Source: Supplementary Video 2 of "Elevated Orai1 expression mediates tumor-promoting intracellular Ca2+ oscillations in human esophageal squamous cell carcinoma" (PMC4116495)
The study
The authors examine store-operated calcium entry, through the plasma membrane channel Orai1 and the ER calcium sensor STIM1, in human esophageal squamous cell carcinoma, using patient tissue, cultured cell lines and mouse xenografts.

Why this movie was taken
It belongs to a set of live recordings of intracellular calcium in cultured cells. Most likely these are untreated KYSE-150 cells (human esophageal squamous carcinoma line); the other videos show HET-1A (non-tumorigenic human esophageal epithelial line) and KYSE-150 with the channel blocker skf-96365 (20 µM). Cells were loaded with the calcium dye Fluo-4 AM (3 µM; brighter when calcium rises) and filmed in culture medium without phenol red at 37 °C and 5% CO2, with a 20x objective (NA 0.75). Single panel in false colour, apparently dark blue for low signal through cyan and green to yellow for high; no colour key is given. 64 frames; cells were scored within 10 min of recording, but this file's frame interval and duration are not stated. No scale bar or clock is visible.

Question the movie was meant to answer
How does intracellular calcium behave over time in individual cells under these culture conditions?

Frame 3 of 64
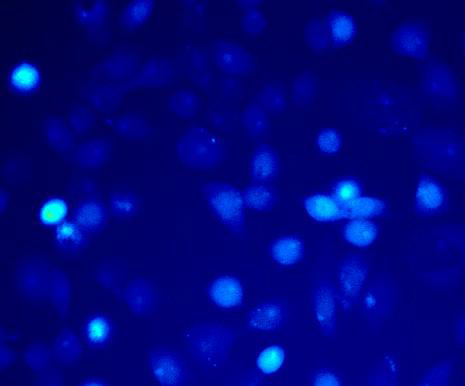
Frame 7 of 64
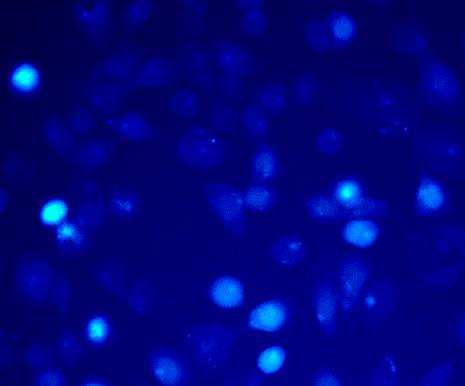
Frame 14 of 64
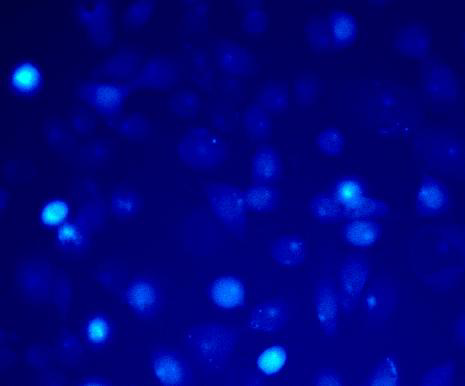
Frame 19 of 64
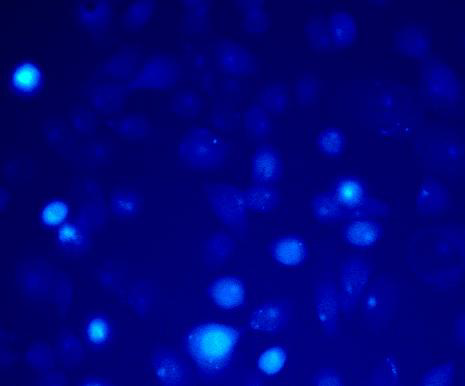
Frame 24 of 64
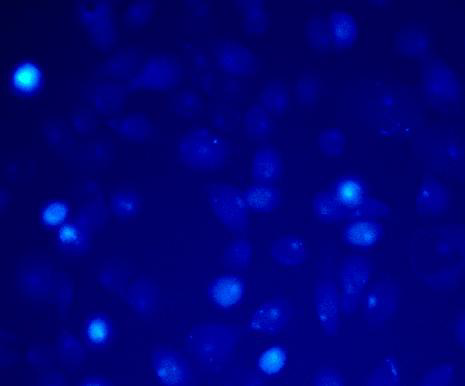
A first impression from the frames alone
Several oscillators speed up through the recording while others keep a fixed beat. Seen: the pair's spread member rises near frames 3, 22, 39, 52 and 63, so its intervals shorten steadily (about 19, 17, 13, 11). The brief spiker at the lower right edge is high near 13, 28, 40-41, 53-54 and again at 64 (about 15, 12-13, 13, 10-11). The large spread cell goes 15, 14, then about 12. The speckled cell peaks near 7, 33, 49 and 64, though a weak rise between 7 and 33 could have been missed. The two lower-left neighbours stay near 10-11 frames and the pair's elongated member does not accelerate, so this is not a change in frame interval for the whole movie. Inference: store refilling or IP3-receptor recovery may be getting faster, for example through warming, rising IP3 or Orai1 entry, or light-induced sensitisation of IP3 receptors. Gradual Fluo-4 loss could also lower calcium buffering. If this is general, counts from a fixed window depend on when after loading the cell is scored. Each cell gives only three or four intervals.

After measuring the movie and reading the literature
Some cells' calcium beats quicken, most do not
In this short recording 4 of 15 repeatedly pulsing cells fire at ever shorter gaps, but the 15 cells together show no reliable speed-up, and the cause of the four sequences was not tested.

The test the general claim needs, intervals against event order across all repeating cells, came out against it. In 15 verified cells the pooled change is -0.5% per event (95% -5.3 to +4.4, p=0.41); 10 slopes fall, 5 rise, and the ten cells the reader did not name split 5 to 5. Tests of mechanism (light dose, temperature, Orai1 or IP3) cannot be run on these files.

What is seen: epithelial cells fire repeated calcium pulses, and 4 of 15 do so at steadily shorter gaps, with edge events included. The left member of the touching pair goes 18.7, 16.8, 13.2, 11.2 frames, and its peaks survive removal of its neighbours' light. The large spread cell goes 15.5, 13.4, 11.9; an unlisted upper-left cell 17.2, 14.9, 14.3; the speckled cell 25.5, 17.1, at least 14.5. The last is doubtful, because a low rise near frame 20 may be a missed event. Two of the reader's five examples fail strict shortening: the spotted cell levels off, and the lower-right spiker goes about 12, 14.5, 12.7, 13.1, 10.6 once its frame-1 event is counted. The two lower-left neighbours keep 10-11 frames and the pair's right member lengthens, so a whole-field cause is insufficient.

Evidence against my reading: four strict shorteners and no strict lengthener exceed chance if edge events count (p=0.009), less so otherwise (p=0.069), and not if the speckled rise counts (p=0.15) or two weak cells are added (p=0.19). Leaving out one irregular cell gives -2.2%, p=0.044, with edge events. A slow-cell effect (-5.5%, p=0.0065) was found with a mis-segmented cell; corrected, it is -0.3%, p=0.47, though the grouping also shifted. A shared 5% shortening would be detected 80% of the time, 3% only half.

No other movie repeats it. The hyperactive one drifts towards longer intervals but is undersampled; one is noisy; one has no repeating cells to test. Settling after loading, dye loss and store refilling remain untested. Baseline loss is greatest in three shortening or partly shortening cells but equal in one that does not.

The paper reports one frequency and a percentage of oscillating cells, without time trend. File order suggests the movie may show HET-1A, which would weaken a tumour-Orai1 reading; unproved. The nearest work opened reports intervals that lengthen after stimulation and mixed single-cell patterns. Verdict: a few genuine falling sequences in a mixed population; no demonstrated general acceleration.

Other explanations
1. A real, cell-specific relaxation in a few cells (first long gap after loading or handling, then settling): 25%. For: left pair, large spread, upper-left, spotted; many cells elevated in frames 1-6. Against: 2-4 complete intervals each; un-named slow cells go 2 falling to 4 rising. Mechanism (store refilling, IP3, Orai1, light) untested.
2. Whole-field cause (warming, frame timing): under 5% as a sufficient cause. Lower-left neighbours stay at 10-11 frames, right pair member lengthens. The frame clock itself is not available.
3. Dye or baseline loss: undecided. Left, speckled and spotted lost most (0.79-0.84) and shorten, which is in its favour; c90 lost as much (0.84) without shortening, and upper-left lost little (0.96) and shortened.
4. Missed early events: open for the speckled cell (frame 20) and, weakly, the left member (frame 33); the large-spread and upper-left traces are flat between peaks.
5. Spill-over from touching cells: tested by regression for the left member and rejected.

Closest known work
Nearest: PMC10754692 (opened passages): after stimulation spike intervals often gradually INCREASE (cumulative refractoriness). Same: slow drift of intervals over a few spikes; differs: opposite sign, agonist-evoked.
PMC5646906 (opened passages): HEK293T spiking differs between cells, some irregular, some settling to near-regular; amplitude falls. Same: heterogeneity; differs: agonist-evoked, no acceleration in passages read.
PMC12341962 (opened passages): oscillation shape changes within a series in STIM1/2-knockout HEK293; differs: shape, not steady shortening.
PMC8836083 (opened passages): same group's KYSE-150 peak-to-peak periods, 0.030 Hz, 5 min window; no trend analysis in passages read.
PMC4116495 (source): no trend.
What would be left as new: progressive shortening in unstimulated cells, seen in 4 of 15 here and not statistically established.

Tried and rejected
Whole-field timing change; spill-over (regression); frame duplication or drift. Automatic peak finding at three thresholds: p=0.26, 0.69, 0.54 with 17/8, 12/9, 9/6 falling/rising; its half-rise version crashed. A curated half-rise version gave +4.7%/event, p=0.86, but that detector mis-read the left member and the irregular top cell, so events were re-verified. The slow-cell effect of a check was re-tested in a check and not kept. Tests the claim needs that cannot be run here: longer recordings, varied light dose, temperature log, a non-leaking sensor, Orai1 or IP3 manipulation in matched cells, and the true frame interval. Literature searches found no report of acceleration, light- or temperature-driven change of this kind; weak evidence, as only titles and abstracts are searched.

